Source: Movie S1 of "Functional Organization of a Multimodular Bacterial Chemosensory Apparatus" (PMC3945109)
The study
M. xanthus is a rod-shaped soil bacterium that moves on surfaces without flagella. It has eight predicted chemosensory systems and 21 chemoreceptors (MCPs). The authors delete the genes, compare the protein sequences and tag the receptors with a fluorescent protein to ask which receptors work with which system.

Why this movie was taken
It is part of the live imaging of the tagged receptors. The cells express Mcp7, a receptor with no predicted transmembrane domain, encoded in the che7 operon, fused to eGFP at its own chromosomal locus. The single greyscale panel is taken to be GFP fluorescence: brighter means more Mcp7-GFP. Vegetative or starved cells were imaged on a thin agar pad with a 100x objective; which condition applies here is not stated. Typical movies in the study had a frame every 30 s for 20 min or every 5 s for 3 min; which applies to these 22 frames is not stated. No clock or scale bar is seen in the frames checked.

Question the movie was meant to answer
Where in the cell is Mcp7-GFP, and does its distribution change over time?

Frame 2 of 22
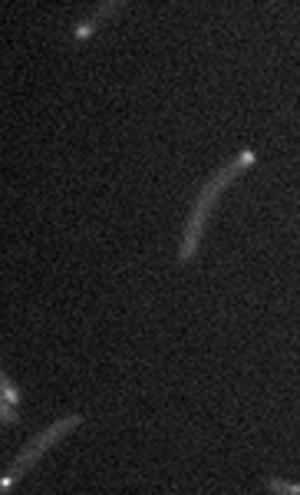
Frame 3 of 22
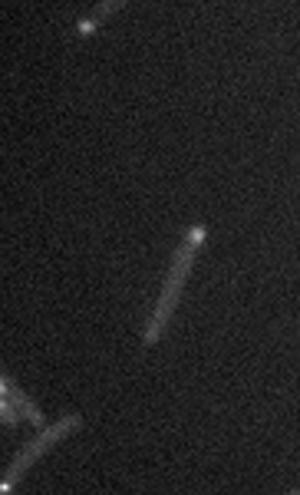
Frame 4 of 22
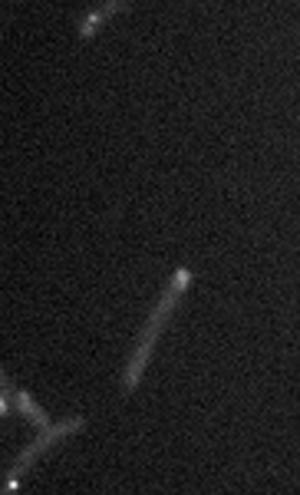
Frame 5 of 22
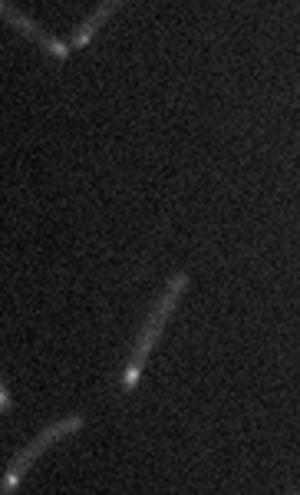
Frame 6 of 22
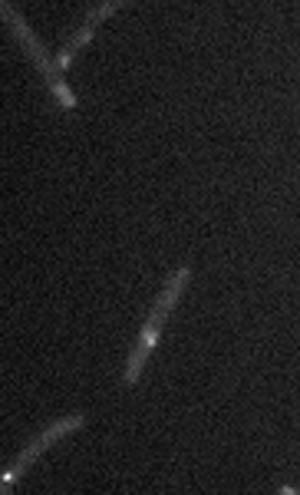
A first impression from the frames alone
The Mcp7 cluster crosses most of the cell in one interval while the cell outline stays in place. Seen: in frame 4 the compact focus is at the trailing pole; in frame 5 a similarly compact focus sits just inside the opposite pole, about three-quarters of a cell length away, and both poles have hardly moved. The rest of the rod does not look obviously brighter, which gives weak support to transfer of an intact cluster. Known: large assemblies usually diffuse slowly in bacterial cytoplasm, and the nucleoid fills mid-cell. Inference: the cluster is unusually free, is carried by something, or dissolves and reforms. A cell exactly retracing its outline after turning around is possible but unlikely.

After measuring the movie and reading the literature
Receptor cluster changes cell poles between two frames
In one cell of a soil bacterium, the bright cluster of the soluble receptor Mcp7 moved once from one end to the other between two frames while the cell stayed put, at about the same brightness, and at other times it stayed at one pole for several frames.

What cannot be tested comes first: nothing was recorded inside the crossing, and there is no nucleoid marker, poison or mutant. How the cluster crossed is therefore open, and the crossing was counted once, in 1 of 1 fully tracked cells and 1 of 21 intervals.

The event is real. Mcp7 is a soluble chemoreceptor of Myxococcus xanthus that gathers into one or two clusters. In the central cell the focus is at 0.92 of the cell length in frame 4 and 0.12 in frame 5, while the cell ends shift 4 and 8 px out of 128. The cell did not turn round, and two clusters were not swapping focus, since the integrated light leaves the old pole.

Did it cross whole? Focus signal is 12.8k before and 14.4k after, and body signal does not rise. Complete dissolution would add about 100 units per px, far above the residual scatter of 17-22, and no sampled frame shows it. Yet the old pole lost 16.6k while the new one gained 11.8k, focus signal varies by up to 45% between dwell frames, and focus and body are uncorrelated. Frame 7 shows a loosened or split cluster. Compact mid-cell positions in frames 6, 8, 9 and 10 favour a mostly intact, mobile cluster, but a dissolve-and-re-form cycle between frames is not excluded.

The same focus sits near one pole for frames 1-4 and 11-18. No single diffusivity among ten tried gave both such dwelling and such a large step. That suggests holding and release or changing mobility; it was tested on one track with a criterion chosen afterwards. At the likely 30 s interval (inferred from gliding speed and an assumed cell length), the apparent diffusivity is about 0.3-0.5 um2/s, so no motor is needed, though one is possible.

A second Mcp7 cell shows smaller shifts and no crossing. The DifA and McpM movies cannot test it.

The source paper already reports that Mcp7 is its most mobile receptor and plots this in Figs 4C and S8C, with subpolar preference in 4A. Figs 5, S6, S7 and S9 add no crossing; the Mcp7-GFP band in S6 runs lower than I expect, an unresolved caveat. The nearest outside result is Shewanella Aer2so, whose cytoplasmic clusters move pole to pole. What remains new is a single-cell description of hop and dwell.

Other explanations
(1) Dissolves and re-forms within one interval (about 20%): a full cycle between frames is invisible; frame 7 is loose; against, no body rise in any sampled frame and compact mid-cell positions later. (2) Directed carriage, e.g. ParA-like (about 15%): for, frames 7-11 run one way and the 0.81 step exceeds the mobile-phase rms of 0.22; against, back-and-forth in frames 5-8; untested. (3) Cell turned on its own outline (<2%): ends moved 4 and 8 px. (4) Two clusters alternating in focus (about 2%): integrated light leaves the old pole. (5) A dropped frame at 4->5 (<5%): neighbours look continuous; would change speed only. (6) Abnormal fusion protein: native locus, but in Fig S6 the Mcp7-GFP band runs below the 92 kDa marker, lower than I expect for 821 aa plus GFP, with a faint band near 35 kDa; effect on clustering untested.

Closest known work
Nearest: PMC9855816 (opened), Shewanella Aer2so-GFP, a cytoplasmic receptor whose clusters move along the long axis from one pole to the other; same kind of motion, other organism, plasmid expression. Source PMC3945109 (opened): same movie, high Mcp7 mobility in bulk. PMC5716589 (opened): FrzCD of M. xanthus, nucleoid-bound, constrained motion; a contrast. PMC5966378 (opened): DnaK-IpaC complexes held polar by nucleoid occlusion, exchanging molecules between poles; suggests polar trapping. PMC12077210 (opened): FrzCD domains, nothing on Mcp7 motion in passages read. PMC6328274, PMC10287910: search summaries only, ParA-type positioning or oscillation. Left as new: only the single-cell description of a near-constant-brightness hop with dwells for Mcp7.

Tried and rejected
First segmentation merged touching cells in frames 9-11; redone with hand-set boundaries. Quarter sums in frames 8 and 11 discarded for neighbour light (background SD 3.2-3.7k). Focus-body anticorrelation was tested and is null with or without frames 9-11 (p = 0.25 and 0.55). The first diffusion test used one fitted value; repeated over ten values. DifA and McpM movies unusable as single-focus controls. Searches found no later work on Mcp7 movement. Two guessed paper ids were not available.

